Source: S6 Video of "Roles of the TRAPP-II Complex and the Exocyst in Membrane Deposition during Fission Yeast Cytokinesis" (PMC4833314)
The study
The authors use live imaging, mutants and electron microscopy in the rod-shaped yeast Schizosaccharomyces pombe to ask where and when membrane is added and removed at the division site, and which vesicle-tethering factors may take part.

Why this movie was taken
It is part of the basic description of Trs120, a specific subunit of the TRAPP-II complex, in living cells; no mutation or drug treatment is mentioned. Three panels show the same field. Left: transmitted light (apparently DIC), showing cell outlines and septa. Middle: Rlc1-tdTomato, a tagged myosin regulatory light chain that labels the cytokinesis nodes and the contractile ring, and so serves as a marker of division stage. Right: Trs120-3GFP. Both fluorescence panels are grey-scale maximum-intensity projections of 13 slices 0.5 µm apart. One frame every 2 min for 80 min (41 frames); a clock in minutes is printed top left. No scale bar is visible; the cells are about 3.5 µm wide.

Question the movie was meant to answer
Where is Trs120 in the cell, and does its distribution change over time relative to the Rlc1 structures and the stage of division?

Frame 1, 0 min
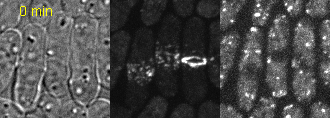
Fission yeast divide by building a contractile ring at the cell middle, then closing it while new plasma membrane and septum wall are added behind it. The ring begins as cortical nodes that recruit myosin-II, marked here by its light chain Rlc1, and actin pulls the nodes together. The membrane arrives on secretory vesicles, which tethers capture before fusion. In other work, TRAPP-II, to which Trs120 belongs, acts at the late Golgi and on Rab11-type trafficking; fission yeast Golgi is scattered through the cytoplasm as separate stacks. The movie asks whether Trs120 stays on such compartments or also moves to the division site, and at which stage.

Three neighbouring cells give a staggered start. Two are at the node stage, with Rlc1 in a broad band of separate spots around the middle, while the third has already compacted its nodes into a continuous ring that still spans the cell width, with no clear septum in transmitted light. Trs120 sits in bright puncta over a cytoplasmic haze, many near cell tips and sides, probably Golgi or vesicle clusters. The dim mid-cell zone in the node-stage cells is probably the nucleus excluding it. A few puncta lie near the middle, but Trs120 forms no band matching the nodes or ring.

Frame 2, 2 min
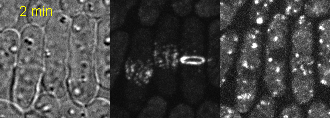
The Trs120 compartments are mobile or short-lived on a scale of minutes. Nearly every punctum has changed place or brightness, so individual ones cannot be followed across a 2 min gap. Movement through the cytoplasm, Golgi maturation and Trs120 binding or leaving membranes could all contribute. The nuclear-sized dim zone in the middle node-stage cell has persisted while puncta rearranged around it, which supports nuclear exclusion.

Myosin-II is changing more slowly. Both node-stage cells still hold Rlc1 in separate cortical spots, so actin-driven condensation has not yet visibly narrowed their bands. In the third cell, the ring has become smoother and more even but still spans the cell width; it is probably maturing, with strands being drawn into one bundle, rather than constricting. Several Trs120 puncta now lie around this ring's level, more distinct than before. That could be early delivery to the division site, but with such mobile puncta one frame cannot rule out chance.

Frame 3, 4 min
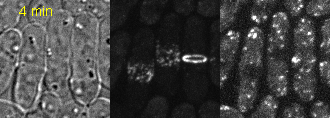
Trs120 has gathered more strongly beside the compacted ring. At 2 min a single punctum sat at one cell edge at the ring's level; now a larger, brighter, lobed patch lies there, with another spot close by. This modestly strengthens the idea of early Trs120 recruitment to the division site, probably on vesicle clusters or a nearby late-Golgi compartment. The patch is one-sided, however, and does not trace the ring, so a Golgi element passing by remains possible. Rlc1 shows that the ring still spans the full cell width, so any recruitment precedes visible constriction.

The node-stage cells show no such enrichment. Rlc1 remains in separate spots, with the band in one cell perhaps slightly tighter, as expected if actin is beginning to pull nodes together. Their Trs120 is mostly away from the middle, including a bright group near one tip, and the probable nuclear zone stays dim. Node assembly alone therefore does not appear to draw Trs120 in.

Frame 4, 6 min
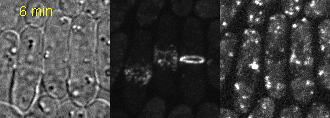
Trs120 at the compacted ring has changed from one lobed patch at a single edge to several puncta spread across the cell at the ring's level, although still heaviest on the same side. Enrichment there in consecutive frames, now on both sides, makes a single passing Golgi element less likely and favours vesicles or late-Golgi membrane gathering at the division site. The puncta do not form a continuous ring, and Rlc1 still spans the full cell width, so constriction has not visibly begun.

A caution comes from the leftmost node-stage cell, where a large, very bright Trs120 cluster has appeared at the edge of the node band while the group at its tip has weakened. It does not follow the node pattern and is probably a Golgi or vesicle cluster that moved or gained Trs120. Bright clusters can therefore appear near the middle within 2 min without a ring. Rlc1 remains in separate spots in both node-stage cells, with little clear condensation.

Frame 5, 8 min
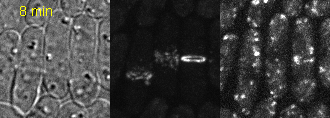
Actin and myosin are now drawing the nodes together in the leftmost cell. Its Rlc1 band has shortened by about a third along the cell in 2 min, leaving an uneven, partly joined strand and a straggling clump just outside it. This fits the pulling of nodes toward one another by myosin on actin filaments. The middle cell still has separate nodes across a broader zone, only slightly narrower than before.

Condensation does not bring Trs120 with it. The large cluster beside the leftmost cell's nodes is gone from that position, and bright puncta lie farther along one side; it may have moved or dispersed, supporting the view that it was a passing compartment. The node planes of both cells still hold less Trs120 than the rest of their cytoplasm, as expected if the nucleus fills the middle.

In the third cell, Trs120 now marks the division site more clearly: a strong patch persists at one edge and a thin, uneven line crosses the cell at ring level. Vesicles tethered at the cortex near the ring would produce this pattern. Rlc1 still spans the full width, so Trs120 accumulates here before visible constriction.

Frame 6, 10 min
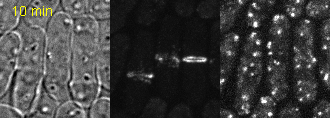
Myosin-II and actin are now compacting the middle cell's nodes as well. Its broad, scattered Rlc1 field has drawn into a tighter, patchy zone with clumps toward both sides, repeating about 2 min later what the leftmost cell did. There, Rlc1 has gone further, into a nearly linear strand with a bright end and a second, fainter strand alongside that probably still has to be pulled in. The third cell's ring is essentially unchanged and still spans almost the full cell width, so constriction is not yet evident.

Trs120 at that ring has thinned: the strong patch at one edge has broken into dimmer puncta, the line across the cell is no longer distinct, and one bright spot sits at the opposite edge. The ring's level nevertheless still holds more Trs120 than any other level of this cell, so compartments are being rearranged or exchanged within a lasting enrichment. Puncta also lie near the middle of both condensing cells, but they are scattered or one-sided, do not follow Rlc1 and add up to no excess there, so passing Golgi elements remain a fair explanation.

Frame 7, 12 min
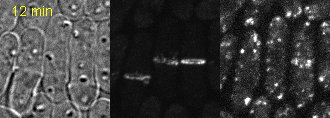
Trs120 compartments have strengthened again at the third cell's division site. Where dim fragments lay at 10 min, several bright clusters now stretch across most of the cell at the ring's level, with the heaviest toward one side, while the rest of that cell holds mostly weak puncta. The site has held more Trs120 than the rest of the cell since 4 min, with an amount that rises and falls. That suggests a maintained pool whose vesicles or late-Golgi membranes keep being exchanged, though Trs120 binding and leaving stationary membranes would look similar. Rlc1 still spans the full cell width, so this again precedes visible constriction.

Myosin-II keeps compacting the other two rings. The leftmost cell's Rlc1 has mostly drawn into a line, with one clump still to be pulled in at an end; the middle cell's zone is flatter and more joined but ragged. Trs120 has little presence at either ring, only faint spots in the middle cell, and its brightest clusters lie toward the tips. Recruitment therefore seems to follow ring assembly, though only one compacted ring supports this so far.

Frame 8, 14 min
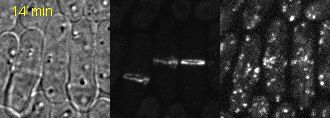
Trs120 compartments have now gathered at a second division site. In the middle cell, which had only faint spots there at 12 min, a bright, lobed cluster covers about half the cell width at ring level, with a smaller spot at the opposite edge. Ring-level Trs120 has gone from slightly below to about twice that elsewhere in the cell within 2 min. It resembles the one-sided patch that appeared in the third cell at 4 min, supporting delivery of vesicles or late-Golgi membrane to assembling rings, although a passing Golgi group remains possible. The dim, probably nuclear zone that filled this cell's middle has gone at the same time. Daughter nuclei moving apart in anaphase would explain that, and may open the middle to these compartments, but space alone would not give an excess. The ring is still ragged but flatter, so full compaction may not be required. In the third cell, Trs120 stays spread across the site as smaller puncta while Rlc1 still spans the cell width.

The leftmost cell's bright puncta have come closer to its ring, but lie mainly beside it. Its Rlc1 again shows two strands joined near the ends, probably the near and far sides of a tilted ring.

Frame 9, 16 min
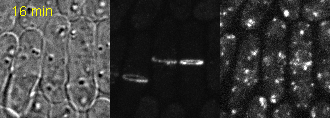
Trs120 has been redistributed at the middle cell's division site: the lobed cluster of 14 min is gone, leaving a dim, diffuse patch on that side and a smaller bright spot toward the other. The level of the ring still holds clearly more Trs120 than the rest of the cell, so compartments have moved or exchanged without leaving the site. This makes a single passing Golgi group less likely. A dim oval now lies between this ring and one tip, where a daughter nucleus would be expected after separating. At the third cell's site, Trs120 persists as a thin, uneven line across the cell at ring level, with its brightest cluster now at the opposite edge. It remains the best case for recruitment before constriction, since Rlc1 keeps its full width.

Myosin-II continues to tidy both younger rings. The leftmost cell's Rlc1 now forms a smooth, closed, tilted loop with its straggling clump incorporated, while the middle cell's is a thinner line with a clump at one edge. Several small Trs120 puncta have come to lie around the leftmost ring. They do not trace it, but its level now holds more Trs120 than the rest of that cell, the first sign of recruitment there.

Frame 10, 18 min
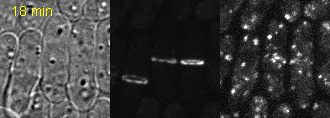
Trs120 compartments have built up further at the middle cell's division site. Where 16 min showed a dim patch and one brighter spot, five or six bright puncta now cluster around ring level across much of the cell, some a little off the ring's plane. Enrichment there in three consecutive frames, in a different arrangement each time, argues against a lone passing Golgi group. The separate puncta suggest several vesicle clusters or late-Golgi elements near the ring rather than Trs120 coating it.

The third cell's site has thinned again: its bright cluster is gone, leaving one strong spot at the opposite edge and a faint trace across, though still more than elsewhere in that cell. The two sites are out of step, as expected if each cell's compartments come and go independently.

Myosin-II has drawn the middle cell's ring into a more continuous line, still with a clump at one edge. No ring has visibly narrowed. The leftmost ring, though closed, keeps only a weak Trs120 excess, less than at 16 min, so a compacted ring does not guarantee strong recruitment at once.

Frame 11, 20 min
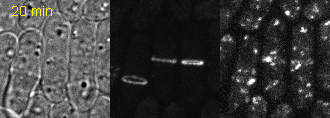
Trs120 compartments are now strongly gathered at all three division sites at once, including the leftmost cell, where the weak excess of 16–18 min has grown to nearly three times the level elsewhere in the cell. There, a large bright cluster sits where one end of the tilted ring meets the cell side, with several smaller puncta across the ring region. This strong gathering comes about 4 min after its Rlc1 loop closed, which suggests recruitment can lag behind ring assembly, although this cell has also hosted a passing cluster near its middle before.

In the middle cell, the scattered puncta have given way to one very bright cluster near one side with smaller neighbours, perhaps because vesicle clusters or late-Golgi elements came together. In the third cell, the thinned signal has recovered as an elongated cluster lying oblique to the ring, so the membrane is beside the ring rather than lining it.

Rlc1 still spans nearly the full width of every cell; the third ring may be marginally shorter, but the difference is too small to call constriction.

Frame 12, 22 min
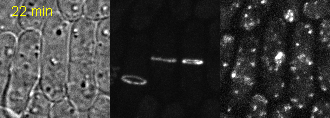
Trs120 compartments remain near all three division sites but have been redistributed within 2 min. In the middle cell, the brightest cluster is now toward the opposite side, slightly off the ring plane, with a tail of weaker puncta running along the cell's long axis. In the leftmost cell, the large cluster at one ring end is gone and the brightest spot lies near the other edge, with a fainter patch between. Clusters may have crossed the cell, or one dispersed while another gained Trs120; the 2 min interval cannot separate these. The third cell's oblique cluster has given way to dimmer, scattered patches. This keeps favouring mobile vesicle clusters or late-Golgi elements near the site over a stable Trs120 coat.

Myosin-II in the third ring is probably starting to constrict: its Rlc1 is slightly shorter again and now clearly shorter than the middle ring, in a cell of similar width. The other two rings hold their size, and no clear septum is visible.

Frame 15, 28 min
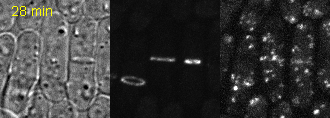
The third cell is now constricting its ring and building a septum behind it. Its Rlc1 has shortened by about a quarter over 6 min, confirming the suspected start at 22 min, while a faint line in transmitted light at 24 min has become a distinct septum reaching both cell sides. New wall and membrane are therefore being added as myosin-II closes in. Trs120 stays there throughout, changing from scattered patches to a thin, beaded line across most of the cell, so recruitment continues into constriction, when membrane demand should be high.

The middle cell's ring remains full-width, yet its single large Trs120 cluster gave way by 24 min to spots at both edges joined by a faint line, then to several clusters across the site. This is its most ring-like arrangement so far and strengthens the case for delivery before constriction. Puncta also persist around the leftmost full-width ring, mostly toward its edges. Vesicles tethered near the plasma membrane could explain these patterns, but many compartments still lie off the ring plane.

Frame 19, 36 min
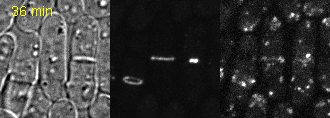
The leftmost cell has now begun to constrict: its Rlc1 loop shrank gradually, by nearly a fifth over 8 min, and a septum line has become distinct in transmitted light. The third cell is further on. Its ring closed steadily to little more than half its 28 min width, while Rlc1 became a short, bright bar, as expected if myosin-II is packed into a smaller circumference. Its septum has also sharpened. The middle ring shortened too little to call constriction.

Trs120 persists at all three sites. In the third cell it alternated between a thin line and broader patches, and its latest signal lies mostly around the shrunken ring. This hints that vesicle delivery follows the ring inward, though passing compartments could contribute. In the middle cell, scattered clusters gave way by 32 min to a beaded line, then to edge patches and a thin line again. That alignment at full width strengthens the case for delivery before constriction. In the leftmost cell, several clusters now lie along the tilted ring.

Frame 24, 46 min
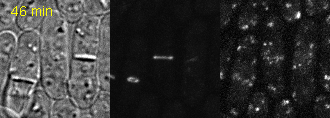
The third cell has finished closing its ring, and myosin-II is leaving the site. Its Rlc1 bar shrank to a spot by 40 min, then dimmed to a faint streak by 46 min beside a strong septum, so the ring came apart as closure ended. Trs120 stayed clustered there until about 42 min, then loosened into scattered puncta and a broad haze around the septum. The septum region still holds more Trs120 than the rest of the cell, so the pool is spreading and beginning to decline rather than leaving at once. This fits membrane traffic tapering off as the barrier nears completion.

The leftmost ring closed steadily to about 60% of its 36 min width as its septum darkened, with dimmer Trs120 clusters still around it. The middle ring has also begun to constrict, though slowly: it shortened a little in almost every frame, by about 15% in 10 min, a third to a half of the pace of the other two rings. Its Trs120 line became a thick, two-layered band at 42 min, then broke up and partly re-formed. Compartments on both sides of the ring plane would explain this better than a coat on the ring itself.

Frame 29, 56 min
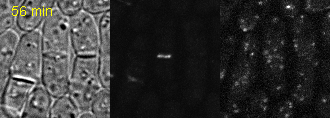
The leftmost cell has closed its ring and is dismantling it. Its Rlc1 loop shrank to a bright spot by about 52 min, faded at 54 min and is now a faint smear beside a strong septum, repeating the third cell's sequence about 10 min later. Trs120 stayed clustered at this site until 54 min, drawing in toward the middle of the septum as the ring closed, and is now weaker. The middle cell is clearly constricting: its Rlc1 bar lost about a third of its width. Its septum line first shows at 52 min, when the focus shifted, so wall may have been there earlier.

Trs120 formed a thin line across the middle ring at 48 min, then a beaded band at 50 min and more scattered clusters afterwards, always with an excess over the rest of the cell. Recruitment thus continues through this cell's constriction, with fluctuations. In the third cell, Trs120 formed a line at the septum at 48 min, after Rlc1 had gone, then declined by 56 min to about the level elsewhere; late septum completion may still draw membrane for some minutes. That cell's septum has now abruptly lost contrast and its sides are notched, probably the first sign of separation, about 16 min after closure. Trs120 is dimmer in dividing and non-dividing cells alike, probably bleached, but the persisting excess in the middle cell shows that enrichment can still be detected.

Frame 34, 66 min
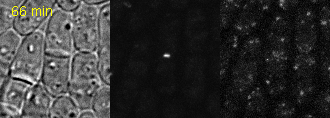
The third cell's daughters are now separating. The septum contrast that began to fall by 56 min was mostly gone by 60 min, and rounded new ends appeared on both sides. This probably reflects digestion of the primary septum, with turgor pushing out the new ends, starting roughly 16 min after the ring closed to a spot. Trs120 briefly formed a weak line there at 60 min, with clusters near the new ends afterwards, so some membrane traffic may continue there after ring closure. The leftmost cell lost its last Rlc1 spot by 60 min and keeps its septum, where only a slight, diffuse Trs120 excess remains.

The middle ring closed steadily to about half its 56 min width as its septum sharpened. Trs120 regathered around it at 58 min as clusters on both sides, became a line across most of the cell at 60 min, then formed a smaller, more central patch by 64–66 min. That inward shift, seen before in the other two cells, supports vesicle delivery following the closing membrane edge. The patch remains wider than the ring, so Trs120 probably marks nearby compartments. The middle site stays about twice as rich in Trs120 as the rest of its cell while the two closed sites have little excess, so their decline follows division stage and is not just bleaching.

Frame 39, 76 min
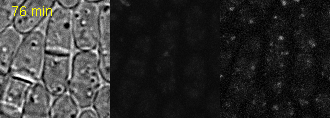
The middle cell has completed ring closure and is dismantling its ring, the third cell here to do so. Its Rlc1 bar shrank to a compact spot by 70 min, dimmed sharply by 72 min and is now barely above background, while the septum became a strong line across the cell. Myosin-II is therefore lost within a few minutes of closure, probably as the ring disassembles.

Trs120 followed the same course more loosely. It was concentrated centrally around the small ring at 68 min and still clustered there at 70 min, then spread into haze and scattered puncta from 72 min. Its excess over the rest of the cell fell gradually, from about twofold at 70 min to a slight one now, as in the other two cells after their own closures. That fits vesicle delivery declining after closure; a general loss of signal would not lower this ratio. In the separated third cell, Trs120 clusters instead lie just behind the new ends, mostly in one daughter at 68–74 min. They may serve remodelling or early growth of that end, which is a guess.

The leftmost septum is still intact over 20 min after its ring shrank to a spot, longer than the third cell took to begin separating. Closure alone evidently does not set separation timing.

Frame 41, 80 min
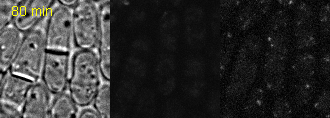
The middle cell has lost the last of its ring: the faint Rlc1 trace still at the septum at 76 min is barely detectable at 78 min and gone by 80 min, leaving only diffuse cytoplasmic signal. Its septum stays intact, as does the leftmost cell's, now more than 25 min after that ring closed to a spot. Both septa look sharper at 80 min, but focus shifted across the whole field, so this need not mean wall thickening.

Trs120 does not regather at either septum. A small cluster lies at one side of the middle cell just off the septum at 78 min, and two puncta sit farther away at 80 min, like ordinary Golgi or vesicle compartments. Both septa now hold about as much Trs120 as the rest of their cells.

Across the three divisions, Trs120 gathers at the site as or after the nodes compact, stays enriched there with marked fluctuations until the ring closes, and disperses over the following minutes. This supports membrane delivery before and during furrowing, though fusion itself was not seen.

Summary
Fission yeast divide by drawing cortical myosin-II nodes into a ring, then closing it while vesicles supply membrane and septum wall is built behind it. Three neighbouring cells show this out of step. One already had a compact ring at 0 min; it began constricting at about 20 min, closed to a spot by 40 min, and its septum began to give way at 56 min, with separate daughters by about 60 min. The other two started with nodes. The leftmost condensed them from 8 min, held a closed loop at 16 min, began constricting at about 30 min and closed by about 52 min. The middle cell condensed mainly from 8–10 min, began a slow constriction at about 36–38 min and closed by 70 min. In each, Rlc1 faded within minutes of closure, while the septum remained. Trs120 sat on mobile compartments, probably late Golgi or vesicle clusters. These were scarce at the node band, gathered as or after the ring compacted, stayed enriched there with marked fluctuations until closure, moved inward with the ring in all three cells, and dispersed over the next several minutes.

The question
Largely answered. Trs120 occupies cytoplasmic puncta throughout and its distribution changes with division stage. Node-stage middles hold less of it than the rest of the cell (0–8 min), probably because the nucleus is there. It then gathers at full-width rings (from 4 min in the third cell, 14 min in the middle, weakly at 16 min and strongly from 20 min in the leftmost), always before clear constriction. Once established, the site usually holds about one and a half to three times as much as elsewhere in the same cell, with beaded lines during constriction (28 and 50 min) and narrowing around shrinking rings (36, 50–54 and 64–70 min). The excess fades within about 6–16 min of each cell's own closure. Bleaching does not explain this: the middle cell stays enriched at 58–66 min while its neighbours have lost most of theirs. Trs120 usually lies beside the ring rather than tracing it. Other work has TRAPP-II tethering vesicles along the whole cleavage furrow (PMC12574955), which fits; but compartment identity, tethering and fusion are not seen here, and there are only three cells.

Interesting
1. Trs120 arrives just as the nucleus-like dim zone leaves the cell middle: in the middle cell, ring-level Trs120 went from slightly below to twice the cell's level between 12 and 14 min. Nuclear departure may open space, or ring assembly and anaphase may share a trigger. The timing is clear in two cells, the cause is not. After arrival the excess fluctuates without disappearing; compartments rearrange within tens of seconds in a faster companion movie, so 2 min sampling may simply catch different small numbers. A nuclear marker, a late-Golgi marker and Ypt3 at high speed, in cells with displaced nuclei, would test this.

2. Two cells that condensed nodes within about 2 min of each other began constricting roughly 6–8 min apart and closed about 16–18 min apart. The rest of the delay came from slow early constriction in the middle cell, about half the later pace until 50 min. Septation-network activity or wall-synthase arrival may set both onset and early speed. The difference is clear, but from two cells. Spindle, Sid2 and Bgs1 markers in many cells would test it.

3. Trs120 lingered at the third cell's septum after Rlc1 left (48 min), reappeared as a weak line at 60 min during separation, then lay near the new ends, mostly in one daughter. TRAPP-II is reported to matter for placing the septum-digesting enzyme Eng1 at the centre of the division plane (PMC12574955), so late Trs120 may deliver it; the later clusters may serve the new end. This is a guess from the only cell that separated. Co-imaging with Eng1 or Agn1, after acute TRAPP-II inactivation, would test it.

